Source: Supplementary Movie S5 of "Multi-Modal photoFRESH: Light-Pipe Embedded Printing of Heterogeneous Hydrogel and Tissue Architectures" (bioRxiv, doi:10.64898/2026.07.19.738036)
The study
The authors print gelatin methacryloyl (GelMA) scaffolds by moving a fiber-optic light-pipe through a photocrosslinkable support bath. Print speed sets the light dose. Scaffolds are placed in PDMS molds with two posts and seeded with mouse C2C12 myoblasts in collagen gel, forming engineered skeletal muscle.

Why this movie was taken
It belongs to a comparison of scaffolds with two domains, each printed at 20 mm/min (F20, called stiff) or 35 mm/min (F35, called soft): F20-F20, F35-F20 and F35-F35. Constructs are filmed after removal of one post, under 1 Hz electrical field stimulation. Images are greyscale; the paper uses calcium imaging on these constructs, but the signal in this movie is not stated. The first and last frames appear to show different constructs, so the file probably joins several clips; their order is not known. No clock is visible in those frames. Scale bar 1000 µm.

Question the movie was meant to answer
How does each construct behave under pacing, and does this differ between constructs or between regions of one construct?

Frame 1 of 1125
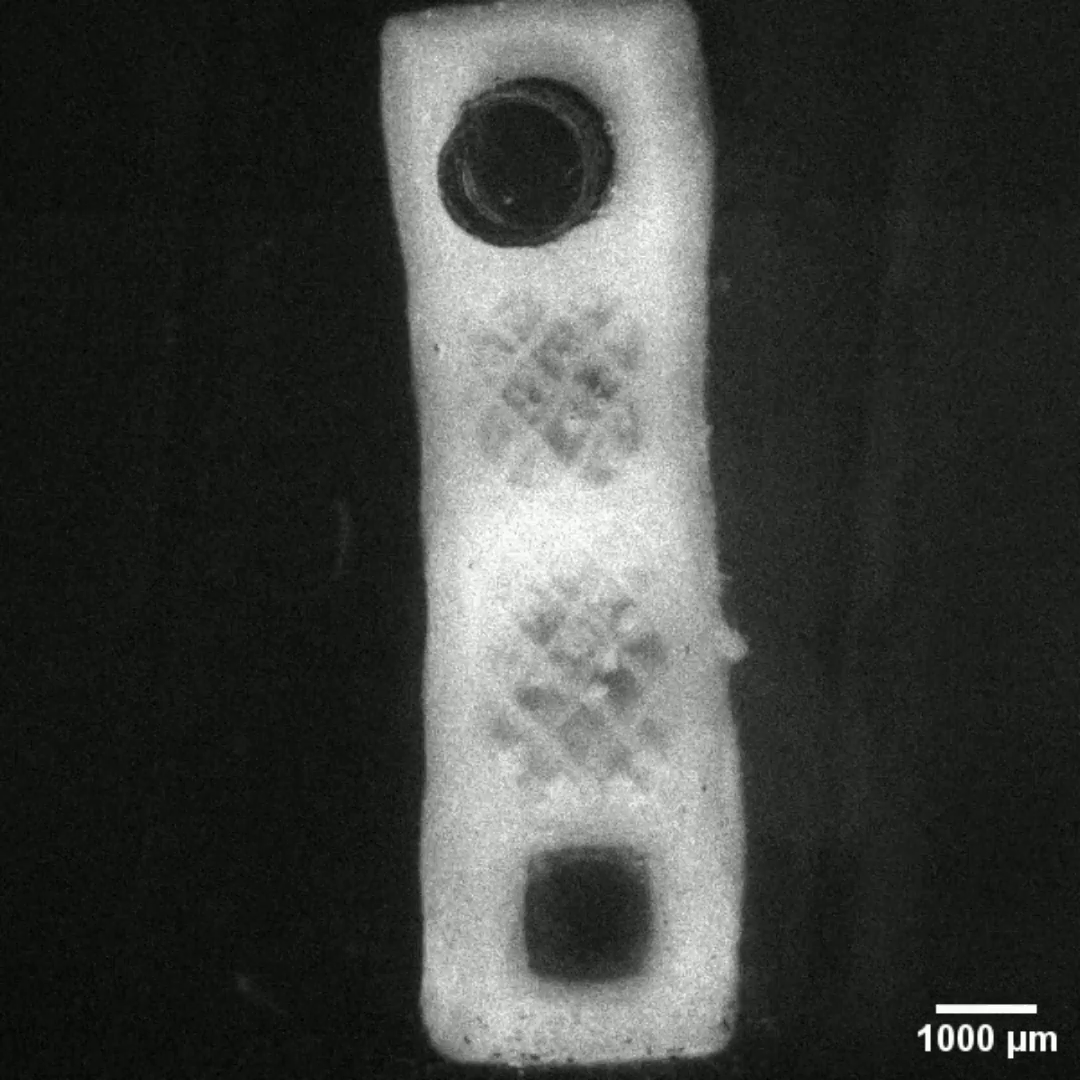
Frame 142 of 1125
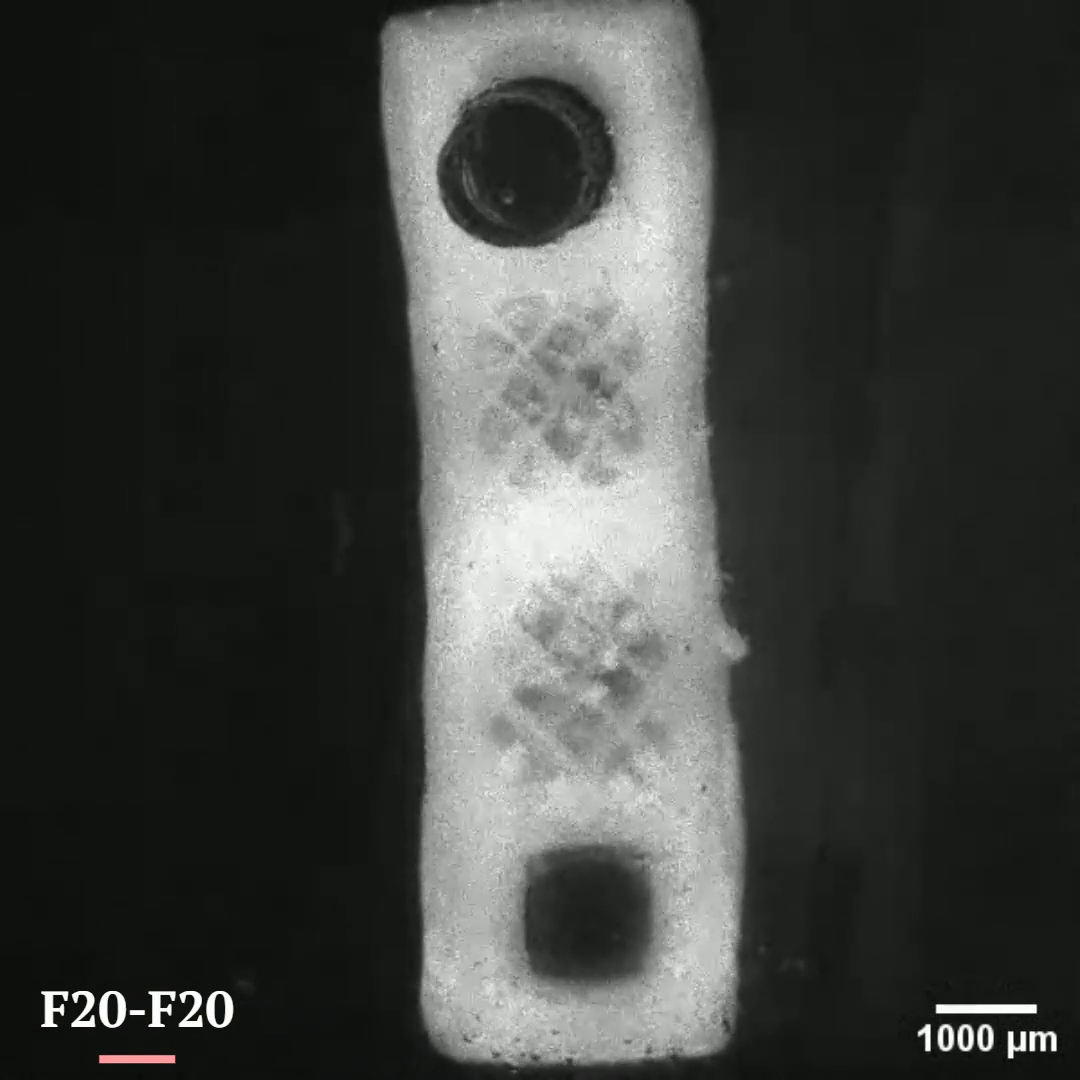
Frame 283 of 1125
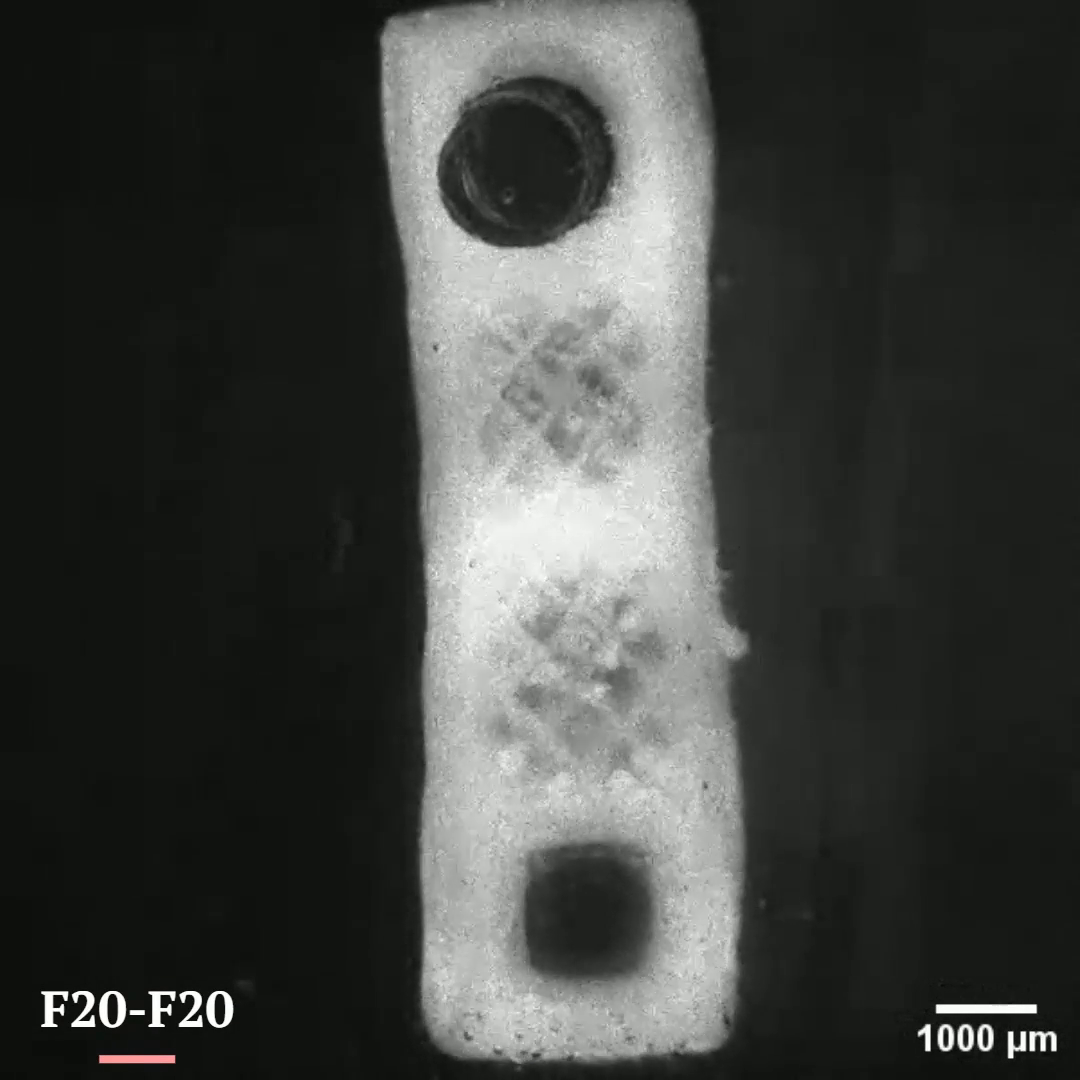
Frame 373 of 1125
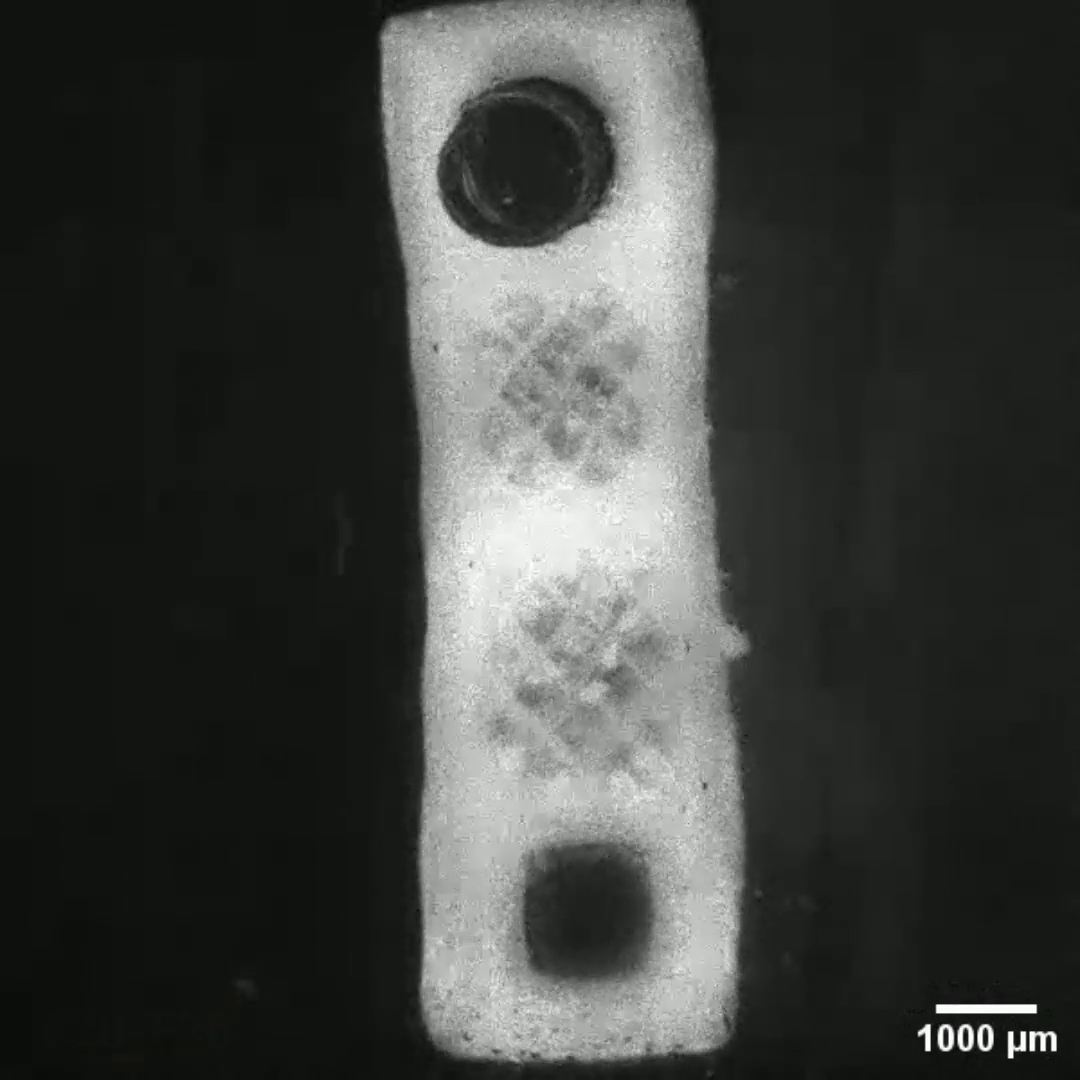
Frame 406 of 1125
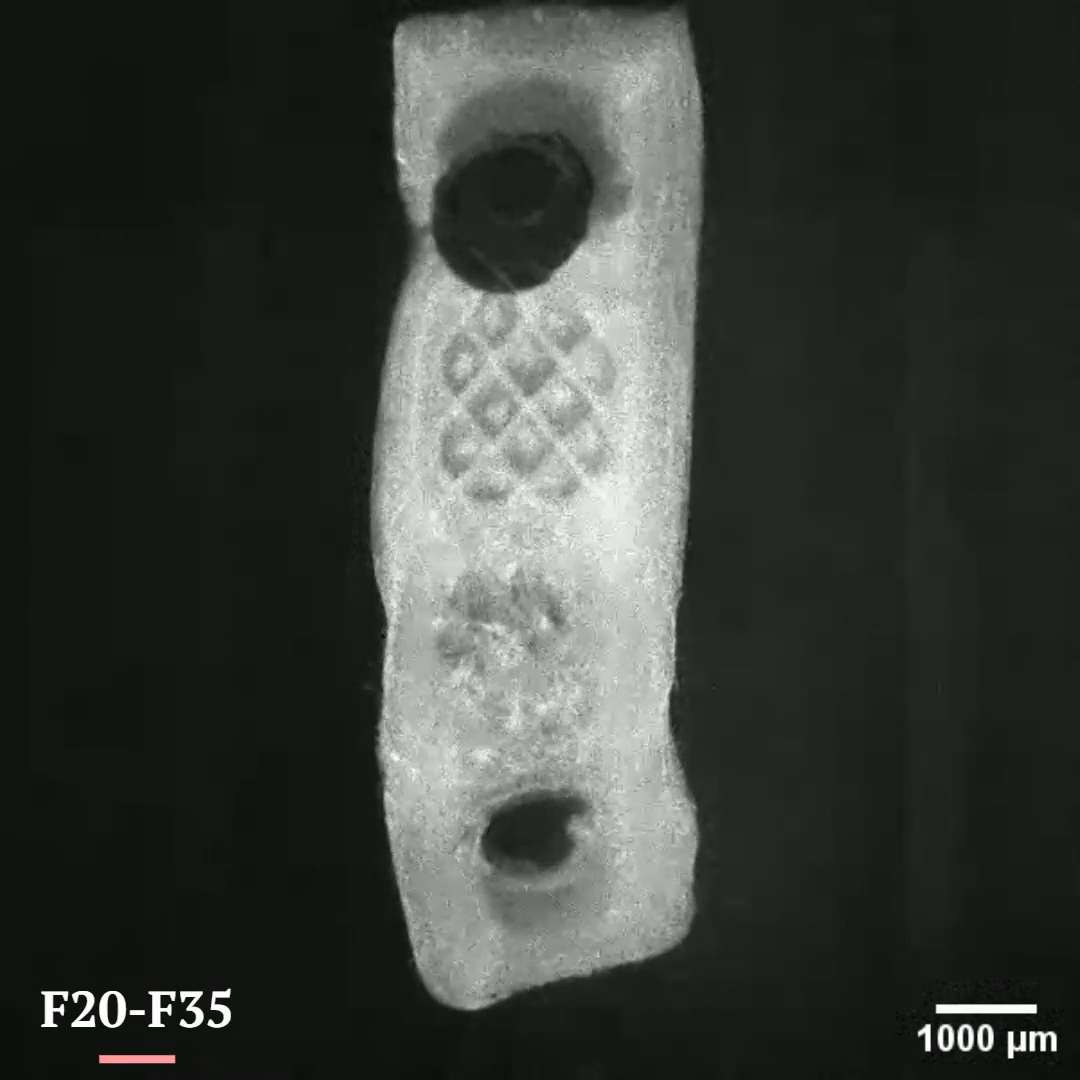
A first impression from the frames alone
Shortening per unit of signal rise is not clearly higher in softer scaffolds, so weaker activation could explain much of the F20-F20 deficit. Measured: signal rise and shortening are about 2% and 0.4% in F20-F20, 7% and 1.1% in F20-F35, and 6% and 1.6% in F35-F35. The ratios are roughly 0.2, 0.16 and 0.27, so they span far less than the fourfold range of shortening. A purely mechanical account predicts similar calcium in all three and shortening that rises with compliance. Inference: the stiff construct may hold fewer, less mature or less loaded myotubes, with passive restraint adding a smaller part. Soft matrix might therefore act mainly through differentiation. Different resting brightness and camera offset between clips could distort the ratios.

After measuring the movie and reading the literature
Stiff-scaffold muscle twitches less and signals less
In three engineered muscle strips, one per scaffold type, the stiffest shortens least on each electrical pulse and also gives the smallest fluorescence rise, so weaker activation may be part of the reason, as the authors already say, but three strips and uncalibrated brightness cannot show how large a part.

When a muscle strip on a stiff scaffold shortens less, the scaffold may hold it back or its cells may be switched on less. The tests that would separate these (isometric force, passive stiffness, calibrated calcium, replicate strips) cannot be run on this movie, so the cause is untested here. What can be checked is the measurement.

It holds, in 3 of 3 strips, one per condition. Signal rises by 2.0, 8.1 and 6.4% (raw) in F20-F20, F20-F35 and F35-F35, and the released end moves 31, 54 and 84 um, or 0.40, 0.78 and 1.37%. The ratios, 0.20, 0.10 and 0.22, do not rise steadily with softness at any offset tried. F35-F35 over F20-F20 is 1.03 or 1.12 depending on the tracked point, and 1.3-1.4 on integrals. Movement does not explain the whole signal. S3 and S4, one anchored strip each, agree in direction: 12.7 against 19.3%.

Several results go against the stronger reading that activation explains most of the deficit. The paper's N = 3 bars, read by eye, give about 2.8, 6.6 and 7.8 um per percent signal. The mixed strip has half the ratio of the others. Its F20 domain has at least twice the signal of the same print in F20-F20, but strain of 0.58 against 0.50%; a tracker control shows that doubling would have been seen. The two F35-F35 domains have similar signal but 2.2-fold different strain, which fits neither simple account. Against a large mechanical part stands the near-equal ratio of the two uniform strips. Scaffold autofluorescence, dye loading and display offset remain possible causes of the signal difference.

The suggestion of fewer or less mature myotubes in stiff scaffolds is untested, and by eye the paper's staining does not favour it (Fig. 4A, S6).

The paper already states that increased contractility is, at least in part, due to increased peak calcium cycling (Fig. 4E,H). It does not plot the ratio. One mismatch merits a question: Fig. 4H gives about 7.5 um for F20-20, while this F20-F20 end moves 31 um per beat.

Soft GelMA favouring C2C12 myogenesis (PMC5383707), matrix impeding engineered muscle (PMC6389954) and cardiomyocyte work separating restraint from altered cells (PMC5509860) or relating shortening to calcium (PMC8416903) are in print.

Verdict: real in these three strips, not matched by the paper's group data, and its main inference is already the authors' own.

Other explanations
1. Activation explains nearly all of the deficit (reader's stronger reading), 0.15. For: F35-F35 / F20-F20 ratio of ratios 1.03-1.12. Against: mixed strip at half the ratio; paper group ratios about 2.8-fold apart; same-print F20 comparison.
2. Mechanics only, equal calcium, 0.05. Against: signal differences here, in Fig. 4E and S3/S4.
3. Signal difference is optical (scaffold autofluorescence, dye loading, undifferentiated cells, depth, display offset), 0.2. For: unknown pedestal, edges far brighter in change than cores (right side of mixed strip 21%). Against: same order in the paper's N = 3. Not excluded.
4. Movement makes the signal: unlikely for the strip total, but edges and the hole rim are contaminated.
Sub-claim, fewer or less mature myotubes in stiff scaffolds: untested and not favoured by the images. By eye, Fig. 4A shows many myosin-positive fibres in F20 domains, and Fig. S6 shows long aligned ones in F25 and more rounded cells in F35. No counts given.

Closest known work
Nearest: the source preprint (opened). Same inference; does not divide shortening by signal.
PMC8416903 (opened, passages; paper's ref. 23): iPSC cardiomyocytes, shortening plotted against Ca2+, soft substrates shift relaxation left (higher Ca2+ sensitivity); peak transients at +10 mV were similar across stiffnesses. Same relation; cardiac single cells.
PMC5509860 (opened, passages): separates passive restraint from matrix-induced loss of shortening and altered Ca2+ handling by detaching adult cardiomyocytes. Same question, decisive design; cardiac.
PMC5383707 (opened, passages): C2C12 myogenesis in GelMA is best at 1-3 kPa. Cells encapsulated; no such ratio in passages read.
PMC6389954 (opened, passages): stiffness of parallel ECM impedes engineered muscle contraction.
PMC7411013 (opened, passages): C2C12 on soft gelatin become highly contractile, though early fusion is slower on the softest gel; 2D.
Ref. 24 (not opened): title says stiffness increases twitch power with calcium in neonatal cardiomyocytes, the opposite direction.
Left as new: only the per-strip ratio and the same-print F20 comparison, on one strip each.

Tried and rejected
Saturation, splices, background pulsing, fades at clip ends. Motion as the whole signal. Offset as the cause of the flat ratio. Endpoint choice: changes F35-F35 / F20-F20 from 1.03 to 1.12. Beat-by-beat signal-shortening coupling: weak, r = 0.35, 0.63, 0.35, confounded by drift. First injection control used one frame and was noisy (F20-F20 recovered 0.15-0.41 of 0.5%); repeated on all beats in a check. The shortest domain window is not relied on. Two skeletal-muscle searches on stiffness with calcium and force found no such ratio: weak evidence of absence.

